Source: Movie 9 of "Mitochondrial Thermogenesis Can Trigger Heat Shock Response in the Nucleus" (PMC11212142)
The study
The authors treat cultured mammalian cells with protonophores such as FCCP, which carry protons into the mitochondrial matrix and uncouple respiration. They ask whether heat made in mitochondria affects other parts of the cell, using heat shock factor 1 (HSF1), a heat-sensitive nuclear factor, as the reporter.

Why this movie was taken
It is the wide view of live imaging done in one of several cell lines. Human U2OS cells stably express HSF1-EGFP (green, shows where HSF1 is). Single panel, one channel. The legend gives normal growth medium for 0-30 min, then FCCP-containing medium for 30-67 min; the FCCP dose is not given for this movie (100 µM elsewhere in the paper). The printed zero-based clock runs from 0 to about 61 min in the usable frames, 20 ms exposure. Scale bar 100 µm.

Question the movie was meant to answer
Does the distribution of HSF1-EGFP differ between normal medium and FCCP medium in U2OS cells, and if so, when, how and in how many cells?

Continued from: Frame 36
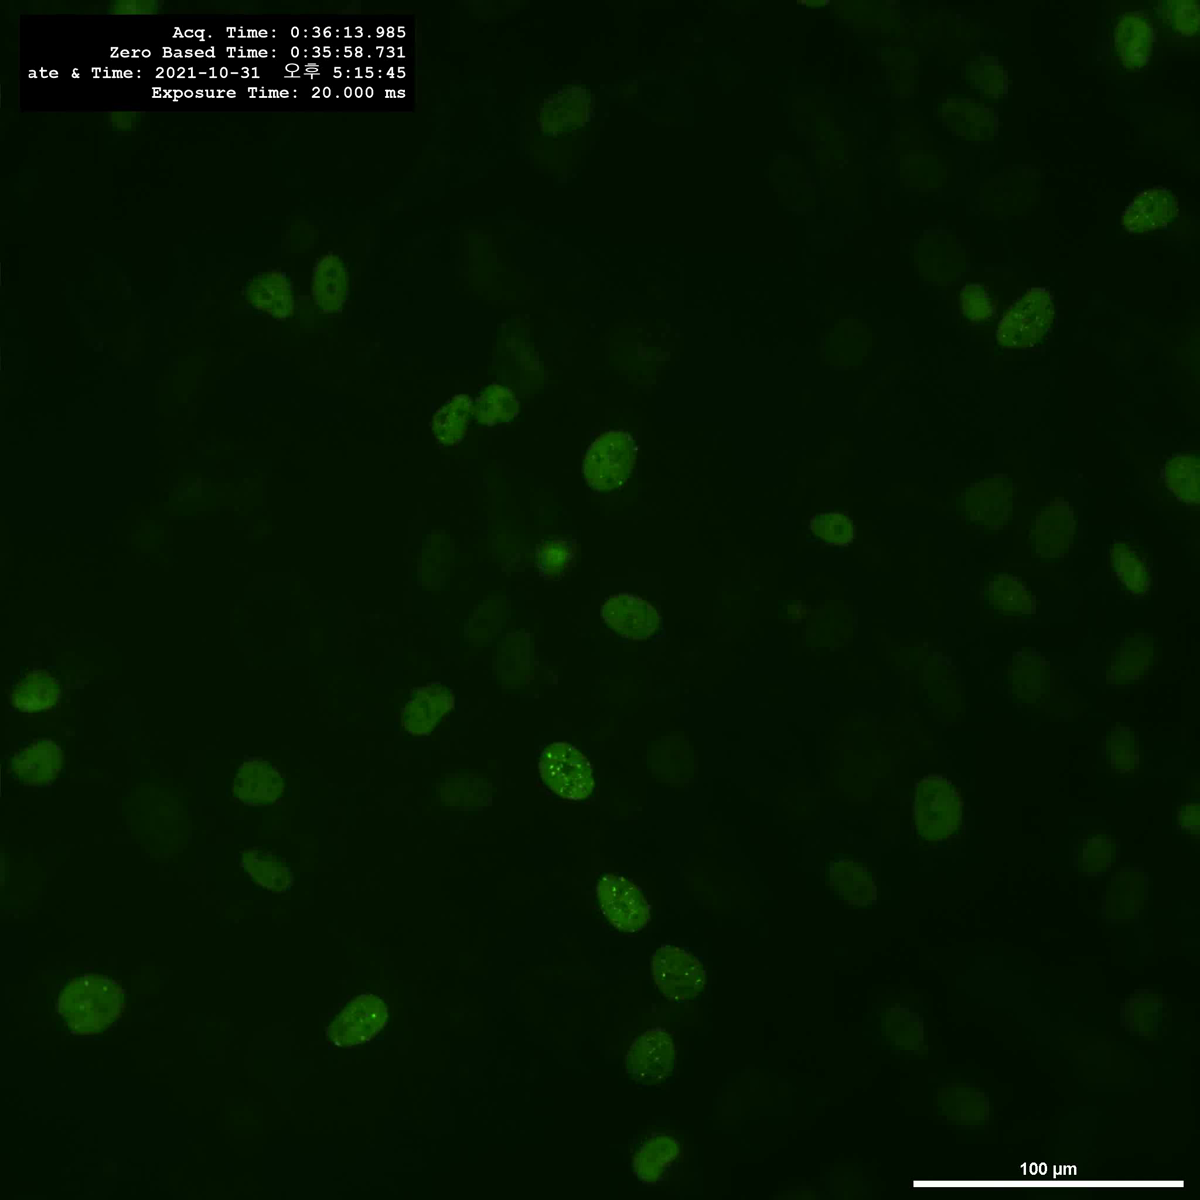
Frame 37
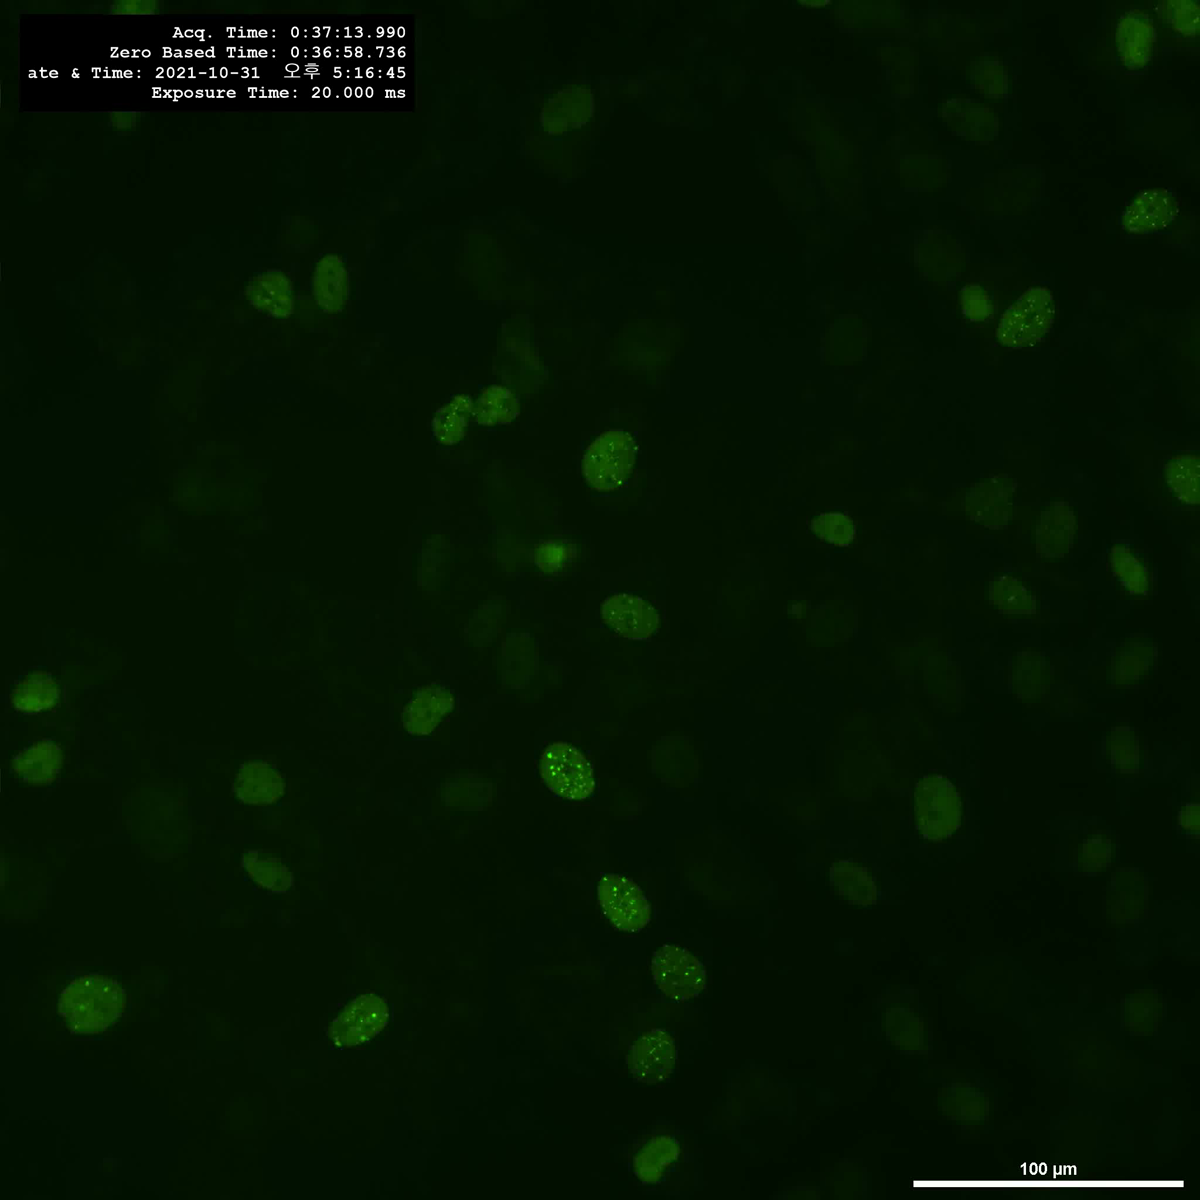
HSF1 clustering is both recruiting new cells and deepening in the early responders. In one minute, foci become clear in the left nucleus of the touching pair, the nucleus just below the rounded cell and several others, bringing the total to roughly fourteen. A few more have only faint grain.

In the first responder, foci brighten while the nucleoplasm between them looks darker, which suggests that they grow by drawing in the diffuse HSF1 pool. Several foci keep their positions within the nucleus, as expected if HSF1 is held at fixed chromatin sites, though one minute is a short test.

Close neighbours now differ: the touching pair, the two nuclei at upper left and the small nucleus beside a strongly speckled one each include a clear responder and a weak or smooth partner. Such cells should meet nearly the same medium, so cell-to-cell thresholds, perhaps in chaperone reserve or mitochondrial state, now seem likelier than uneven FCCP arrival alone. Several bright nuclei remain smooth.

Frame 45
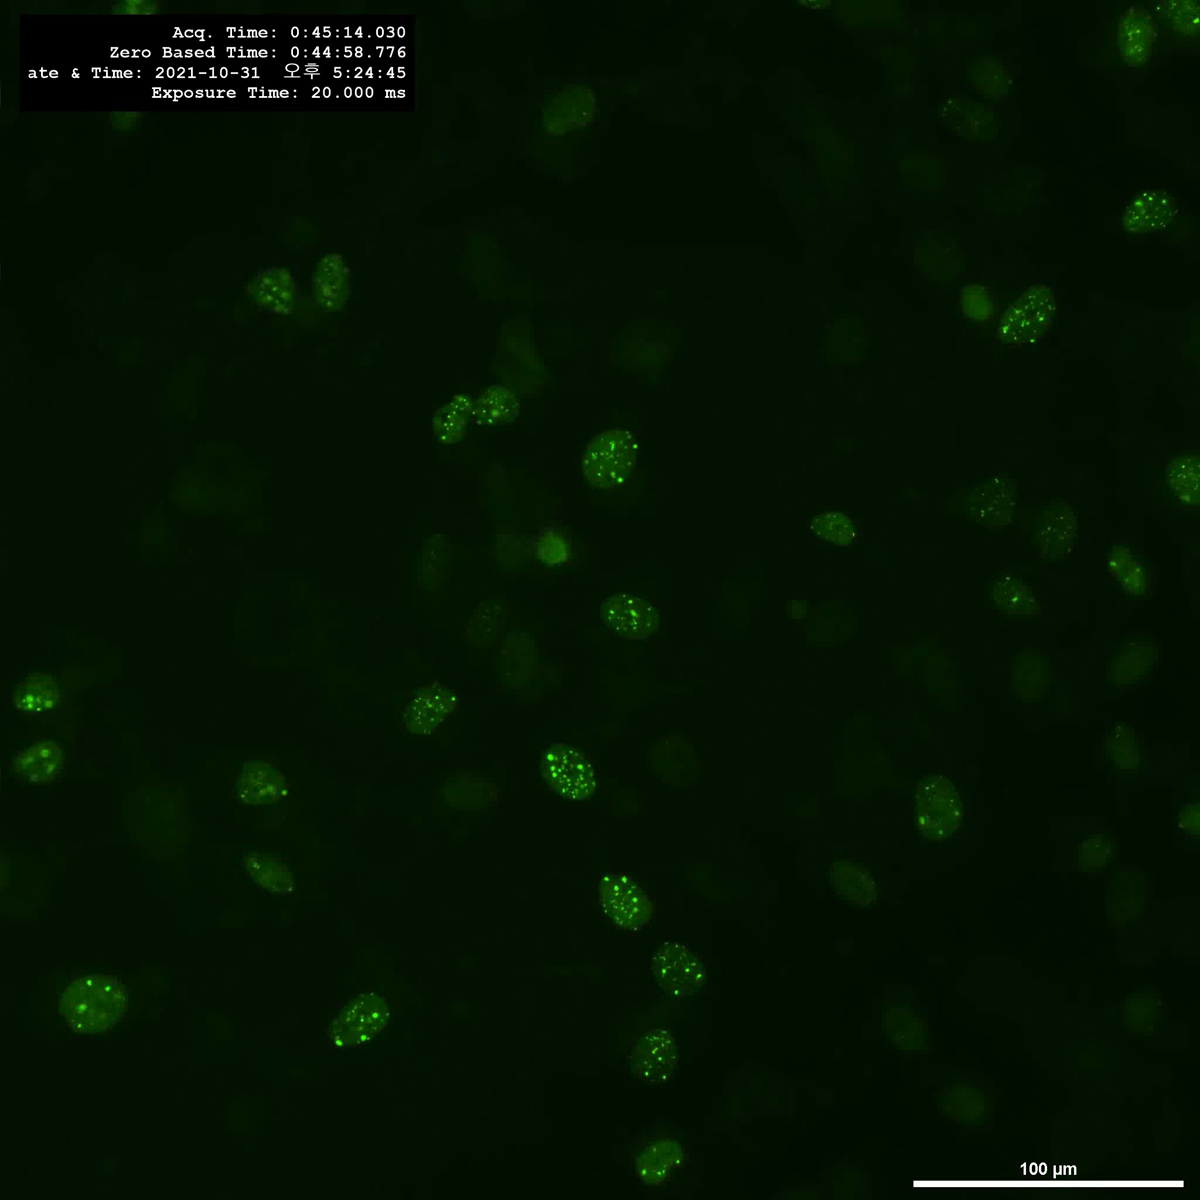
HSF1 clustering has now reached nearly all bright, well-resolved nuclei, roughly thirty in all, about 15 minutes after the scheduled switch. Most late responders show foci by 40-42 minutes, after which fewer new nuclei join. The lagging partners in the touching pair and the upper-left pair have responded, so many of the earlier neighbour differences were delays rather than resistance. Several dim nuclei also form fine foci, again arguing against a simple expression threshold.

In early responders, foci brighten and enlarge at largely stable positions while the nucleoplasm between them falls to about four fifths of its starting signal. The share of nuclear signal held in foci rises from about 4% to 18% in a typical responder, strengthening the idea that anchored sites recruit diffuse HSF1. The number of foci varies: the large lower-left nucleus keeps a few bright ones and much diffuse HSF1, while the first responder has many. Site accessibility or the fraction of HSF1 activated may differ between cells.

The small nucleus beside the speckled one remains almost smooth, and a blurred nucleus near the top has only its first two or so points. No nucleus clearly reverses, suggesting that the stress persists.

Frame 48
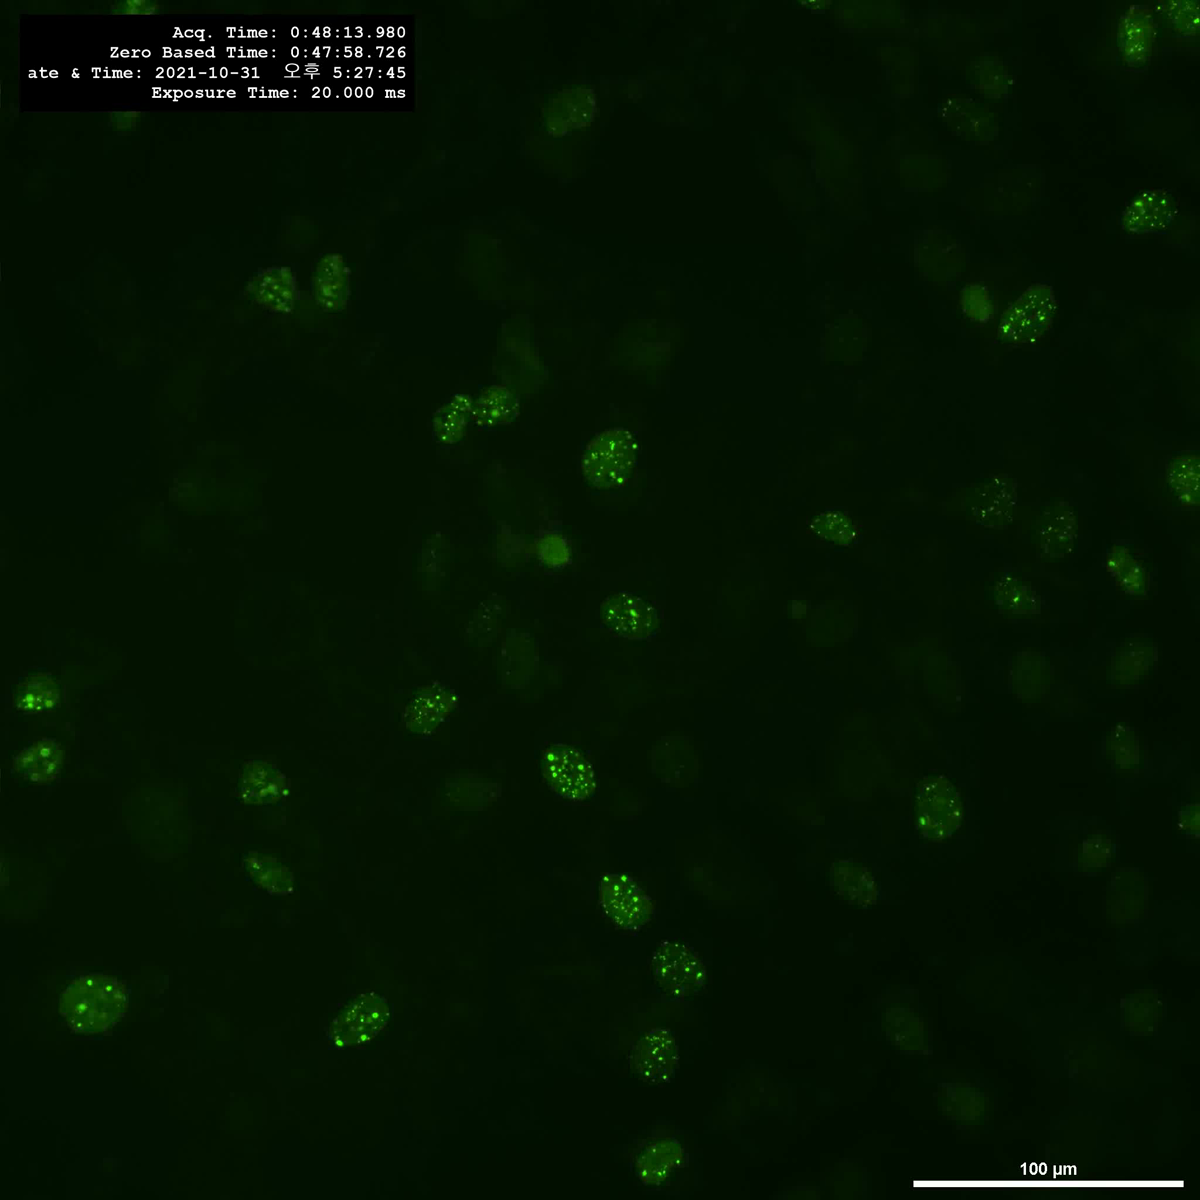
HSF1 is still assembling about 18 minutes after the scheduled FCCP switch, although few new nuclei join. The early responders keep almost the same foci in the same arrangement, but these go on filling: in a typical responder the share of nuclear signal in foci rises from about 18% to 24% in three minutes while the nucleoplasm dims slightly further. The sites are therefore mostly set, and recruitment to them is not finished. The large lower-left nucleus still has only a few bright foci in abundant diffuse HSF1, so a limited set of active binding sites, or activation of only part of the pool, remains plausible. In heat-shocked HeLa cells, HSF1 in stress bodies recovers from photobleaching with a half-time of about a minute (PMC3704536), so the foci here probably also exchange molecules, with arrival exceeding release.

Slow recruitment continues in dim cells: several nuclei at the right gain fine points. The small nucleus beside the speckled one still lacks clear foci inside it. No responder reverts, as expected if the stress persists with FCCP present, although this does not identify heat as its cause.

The formerly blebbing cell becomes smoother and rounder, so its blebbing may have subsided; its fate is unresolved.

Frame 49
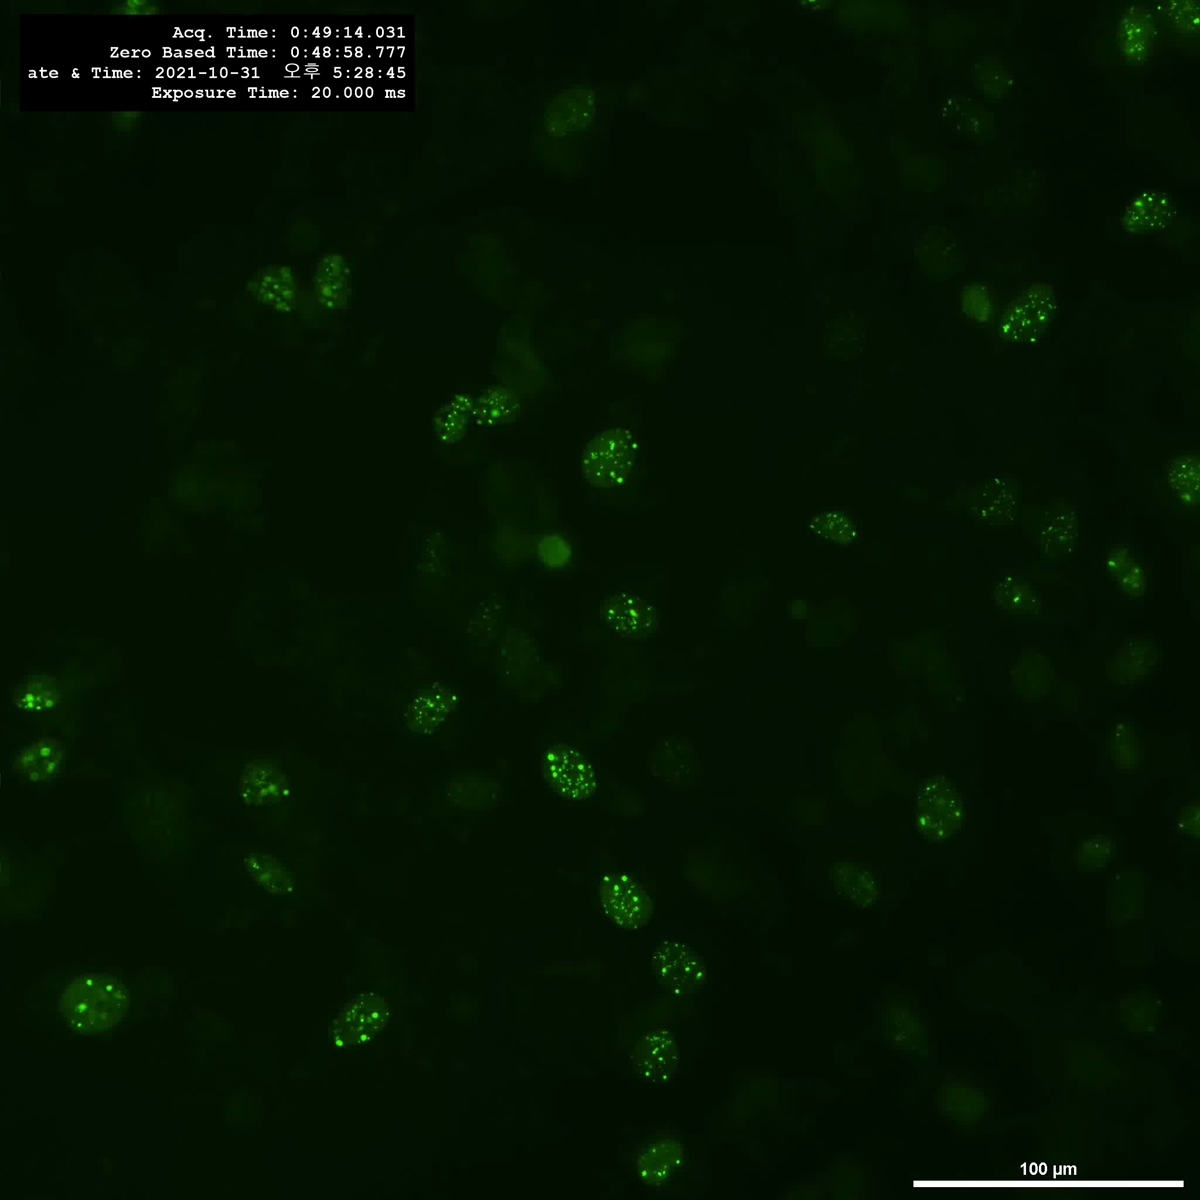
HSF1 clustering is sustained about 19 minutes after the scheduled switch. The bright responders keep the same foci in the same places, and the large lower-left nucleus still has only a few bright ones. Whatever keeps HSF1 assembled is therefore still acting, with no sign of recovery.

Several dim nuclei now show fine points more plainly, including those below the rounded cell and the dim oval one right of the lowest speckled group. The bright oval nucleus at lower right also resolves a few more small foci. Such gains appearing together in scattered cells are not a new wave of activation: the compressed recording redraws the whole picture at this frame, so faint detail that had been building up becomes visible at once. Many of the same dim nuclei already had a few points in the preceding minutes, so low-expressing cells do respond, more slowly or less visibly than bright ones, and earlier counts missed some.

The small nucleus beside the speckled one now shows about three small foci, more than ten minutes after its neighbour, so it is probably a late responder rather than a resistant cell.

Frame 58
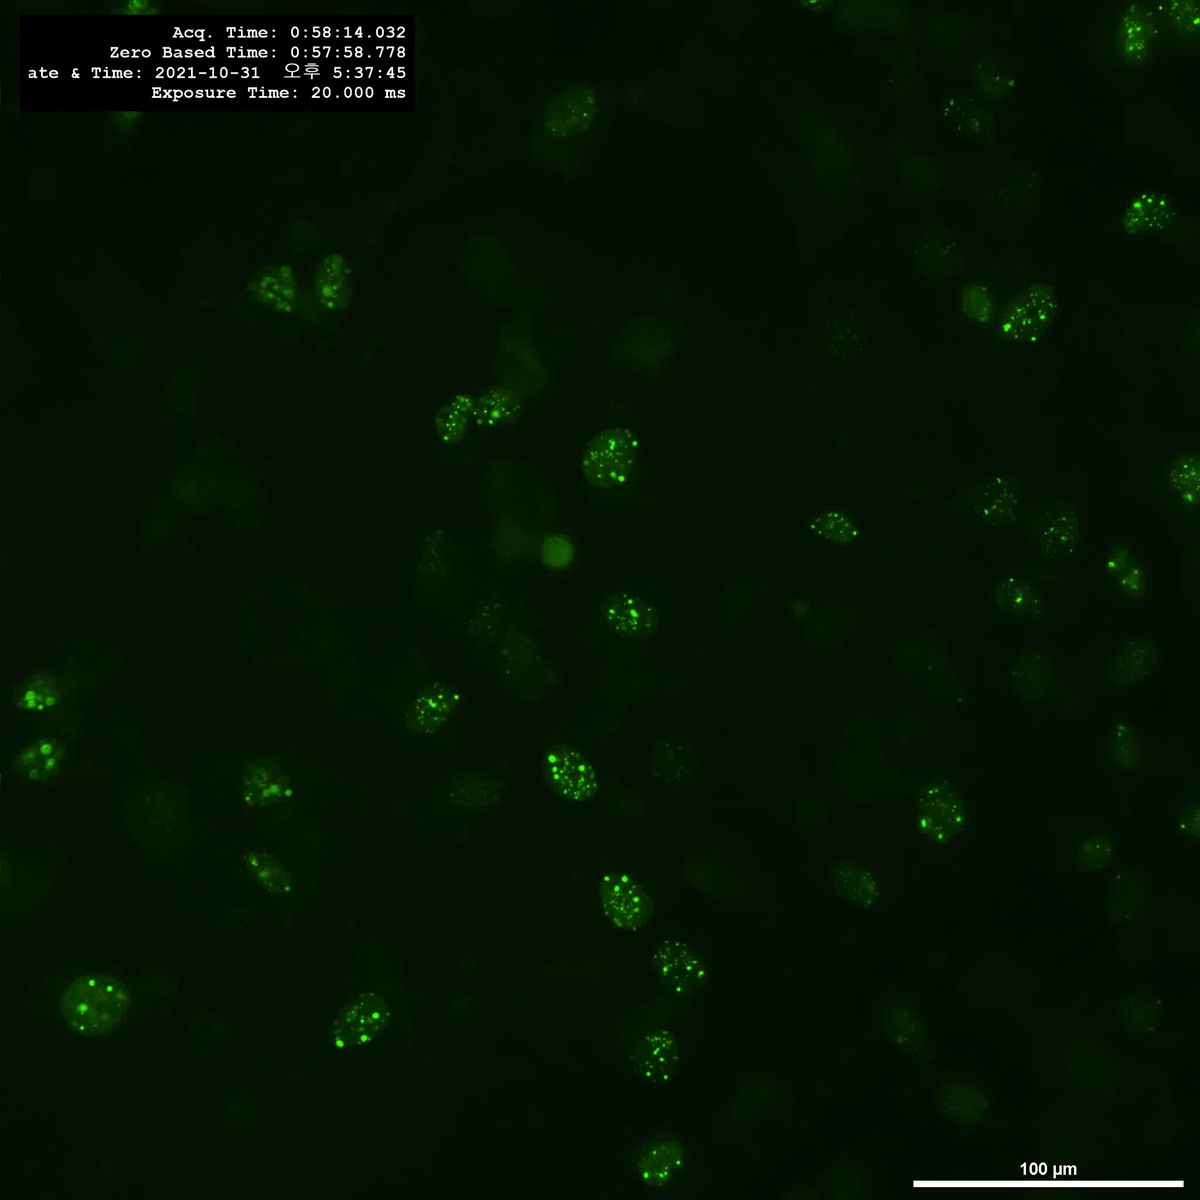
HSF1 keeps accumulating slowly in its foci for another nine minutes, to about 28 minutes after the scheduled switch to FCCP. The strong responders keep recognisable arrangements of foci even where whole nuclei shift by about a micrometre, which strengthens the case for anchored sites, probably on chromatin. In a typical responder the share of nuclear signal in foci rises from about 28% to 33% and the nucleoplasm dims a little more, so the same sites are still drawing on the diffuse pool. Distinct foci mostly stay separate; I see no clear fusion.

No nucleus returns to a diffuse pattern. In heat-shocked cells, newly made chaperones help switch HSF1 off, but this often takes longer than the time observed here, so persistence fits either continuing stress or feedback that has not yet built up.

Several dim nuclei at the right and top gain fine points, so slow recruitment continues there. The small nucleus beside the speckled one keeps its few small foci and develops a brighter patch at one end, but it still has far fewer than its neighbour although it is brighter than some responders, so low expression is an unlikely explanation for its delay. The rounded cell stays smooth, and its viability is uncertain.

